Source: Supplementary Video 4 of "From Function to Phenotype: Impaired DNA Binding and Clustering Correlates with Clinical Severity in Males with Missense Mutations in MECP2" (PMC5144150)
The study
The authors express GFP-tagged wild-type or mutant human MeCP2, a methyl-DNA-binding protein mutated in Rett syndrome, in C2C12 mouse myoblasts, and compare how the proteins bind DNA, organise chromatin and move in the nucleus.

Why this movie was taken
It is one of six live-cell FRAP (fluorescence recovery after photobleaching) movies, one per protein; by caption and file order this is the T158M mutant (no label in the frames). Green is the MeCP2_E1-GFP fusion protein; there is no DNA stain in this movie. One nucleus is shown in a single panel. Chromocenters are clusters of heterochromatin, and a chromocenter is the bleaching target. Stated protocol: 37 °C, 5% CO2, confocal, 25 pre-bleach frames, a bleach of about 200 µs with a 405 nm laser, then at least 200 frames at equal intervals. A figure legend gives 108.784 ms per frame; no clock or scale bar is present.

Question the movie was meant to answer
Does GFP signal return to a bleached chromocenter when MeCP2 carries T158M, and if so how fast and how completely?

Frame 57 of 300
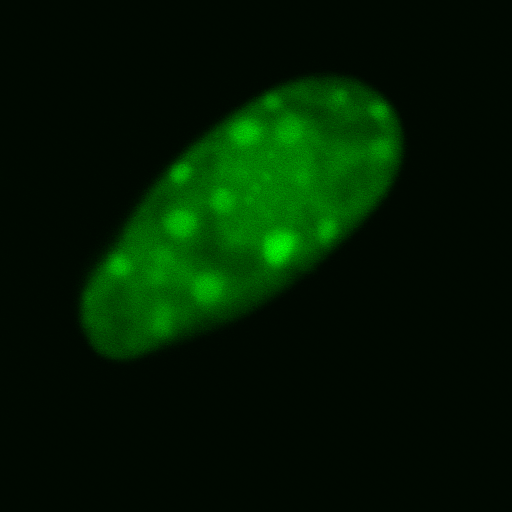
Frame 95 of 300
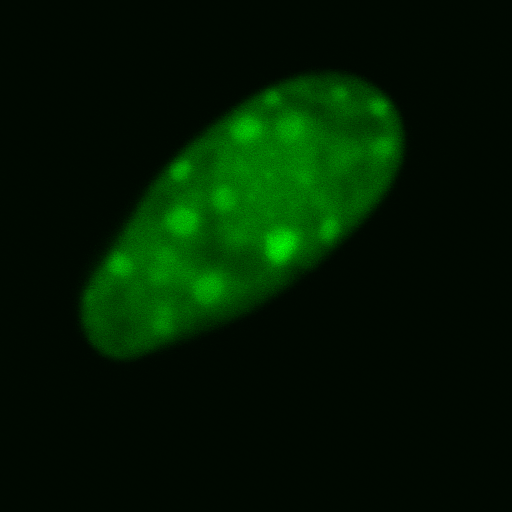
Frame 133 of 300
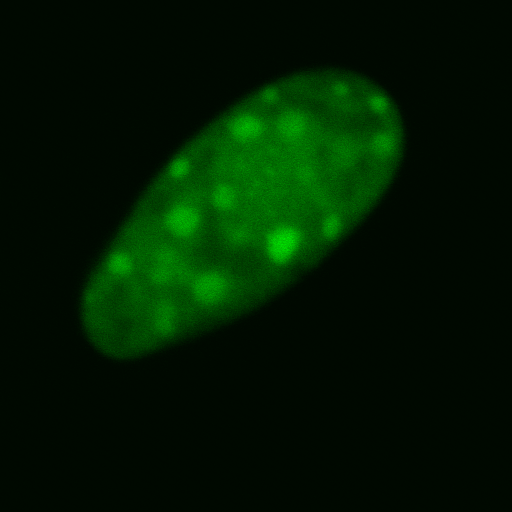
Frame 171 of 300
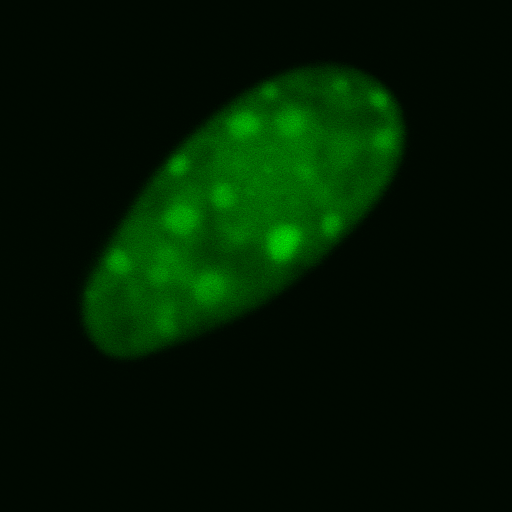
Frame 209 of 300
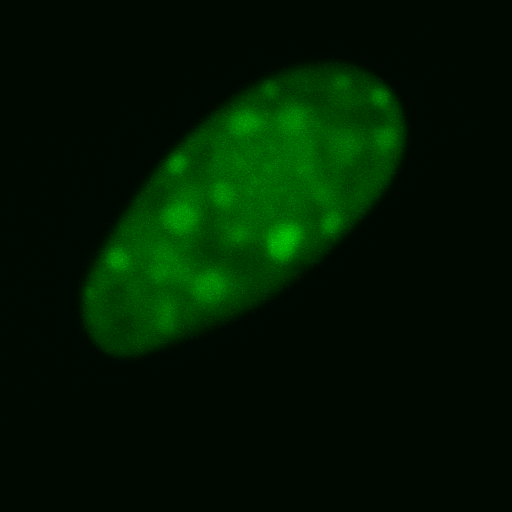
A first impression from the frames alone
The missing T158M fraction may be geometric, and total protein in the bleached chromocenter may rise after exchange is complete. The notes measure brightness at about 85-87% of the neighbour-corrected level from 5 s to the end, while the outline area grows by about 16% at 5 s and about half by the end. Multiplied, relative total signal is near its starting value at 5 s and clearly above it by the end. If that holds, no slow-binding fraction is needed, and the flat brightness plateau hides continued gain of protein by a body that is expanding or accepting more MeCP2. The product is rough: outlines are blurred, nucleoplasmic signal is included, and a tilting nucleus could bring a wider section into focus.

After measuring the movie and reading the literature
Bleached chromocenters spread; protein gain not shown
After the bleaching flash the targeted chromocenter spreads more than every unbleached one in 5 of 6 movies, which can hide part of the signal that returns, but the T158M movie does not show total protein rising above its starting level.

The claim needs three tests: that the bleached chromocenter grows more than its peers, that blur or dimming cannot fake this, and that total signal passes its starting value. The first two could be run and mostly passed. The third came out against the claim. A fourth, volume from a z-stack with a DNA marker, cannot be run.

Total signal: in T158M the background-subtracted integral ends at 0.70-1.05 of the neighbours', above 1 in one of five settings, and at 0.62-0.94 against the three narrow-end neighbours. Two isolated neighbours give 1.15. It is near the start within large error, not clearly above. In the other movies it never exceeds 1 (0 of 5); P152R comes nearest at 0.85-0.90, and WT is lowest at 0.37-0.46.

Area: the struck T158M chromocenter is larger by 16-22% at frames 48-68 and by 44-89% at the end, against 2-8% for the median neighbour, so the first reader's figures are about right. It outgrows every neighbour in four of five settings and is 4th of 18 in the other. The same holds in every setting for WT, P152H, P152R and P152A; R111G is the exception, ranking 2nd-5th. Simulated dimming produced no growth, and simulated blur large enough to approach the growth would soften the edge far more than observed.

Together: in T158M and P152R, both fast exchangers, part of the missing brightness can be dilution in a larger body. That no slow fraction is needed is not shown. In the remaining four movies a deficit in total signal persists; in the slow ones recovery is also incomplete.

The intensity reference is weak: the flash brightened unbleached chromatin, 10% overall here and 3.3-fold among P152H neighbours. GFP photoswitching is the likely reason (inference).

Cause is untested here: no mock bleach, no 488 nm bleach, no damage marker. The nearest paper opened used the same cells, GFP-MeCP2 and 405 nm light, found 1.4-1.6-fold chromocenter growth within 1-2 minutes, none significant with 488 nm, and linked it to DNA repair. UVC does likewise in 3T3 cells. The published frame interval is uncertain (108.784 ms in the legend, about 1 s by figure labels).

The source paper reports only normalised intensity and a mobile fraction of 0.79 for T158M and never mentions size. What is left as new is narrow: the known spreading also occurs in these FRAP movies, one cell per protein, and may bias their plateaus.

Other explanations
1) Focus drift or nuclear flattening (about 20% as sole cause in T158M, about 7% for the set). For: nucleus shifts and its area grows 6.7%; other T158M chromocenters grow up to 1.5-1.9 in some settings; WT neighbours up to 1.5. Against: target ranks first in 5 of 6 movies; blur control fails to match. Axial movement is not directly tested.
2) A truly slow or immobile fraction lowers the plateau (about 50% as a partial contributor in T158M). For: two of five end settings have an interval wholly below 1; a deficit in integral is clear in P152A, P152H, R111G and WT. Against: the other three T158M intervals reach or exceed 1.00.
3) GFP photoswitching distorts the intensity reference (very likely contributes; does not explain area). For: neighbours brighten 10-20% in most movies and 3.3-fold in P152H. It inflates the reference and could fake a deficit.
4) Net loss of fluorophore from the surrounding pool (small contribution): local background 0.84 against 1.01 for neighbours at frames 49-68.
5) Rim recovers before core (about 5%): the T158M core is flat-topped, and area grows long after exchange has levelled.
6) The body takes up extra MeCP2 (about 8%): above 1 in only one of five settings.

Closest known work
PMC6949026 (opened), Chagin et al. 2019, nearest: C2C12 cells, GFP-MeCP2, 405 nm microirradiation of a chromocenter; MeCP2-marked area 1.4-fold at 60 s and 1.6-fold at 120 s, recompacting after about 2 h, no significant growth with 488 nm. Same: cell line, label, wavelength, effect size. Differs: a DNA-repair experiment with about 10-22 cells, wild-type MeCP2, no FRAP plateau or Rett mutants. Left as new: that the spreading is present inside MeCP2 mutant FRAP movies and can bias their brightness plateau.
PMC8065061 (opened): UVC laser decompacts the hit mouse pericentric domain within minutes; differs in UVC, Hoechst, 3T3.
PMC4169462 (opened): GFP photoswitching distorts FRAP; bears on the intensity reference only.
PMC12276361, PMC9458887: seen as search openings only.

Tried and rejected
Free-background Gaussian fits gave a 2.6-fold rise in integral, but background fell to 0 and width doubled, and a neighbour did likewise (1.6-fold): degenerate. A low-percentile ring in the sloping nucleoplasm gave integral 0.27 and inflated area: unstable. First WT tracking lost the dim disc (width 8-11 px): repeated with local peaks. Areas before about frame 50 in P152A, P152H and WT are unreliable at low contrast. Whether partly bleached near neighbours also swell was inconclusive: few exist; in P152R at dose 0.86-0.97 growth is 1.05-1.12, in R111G at dose 0.82 it is 0.89, which does not support a dose effect. A first version of the control script timed out without output and was rerun.

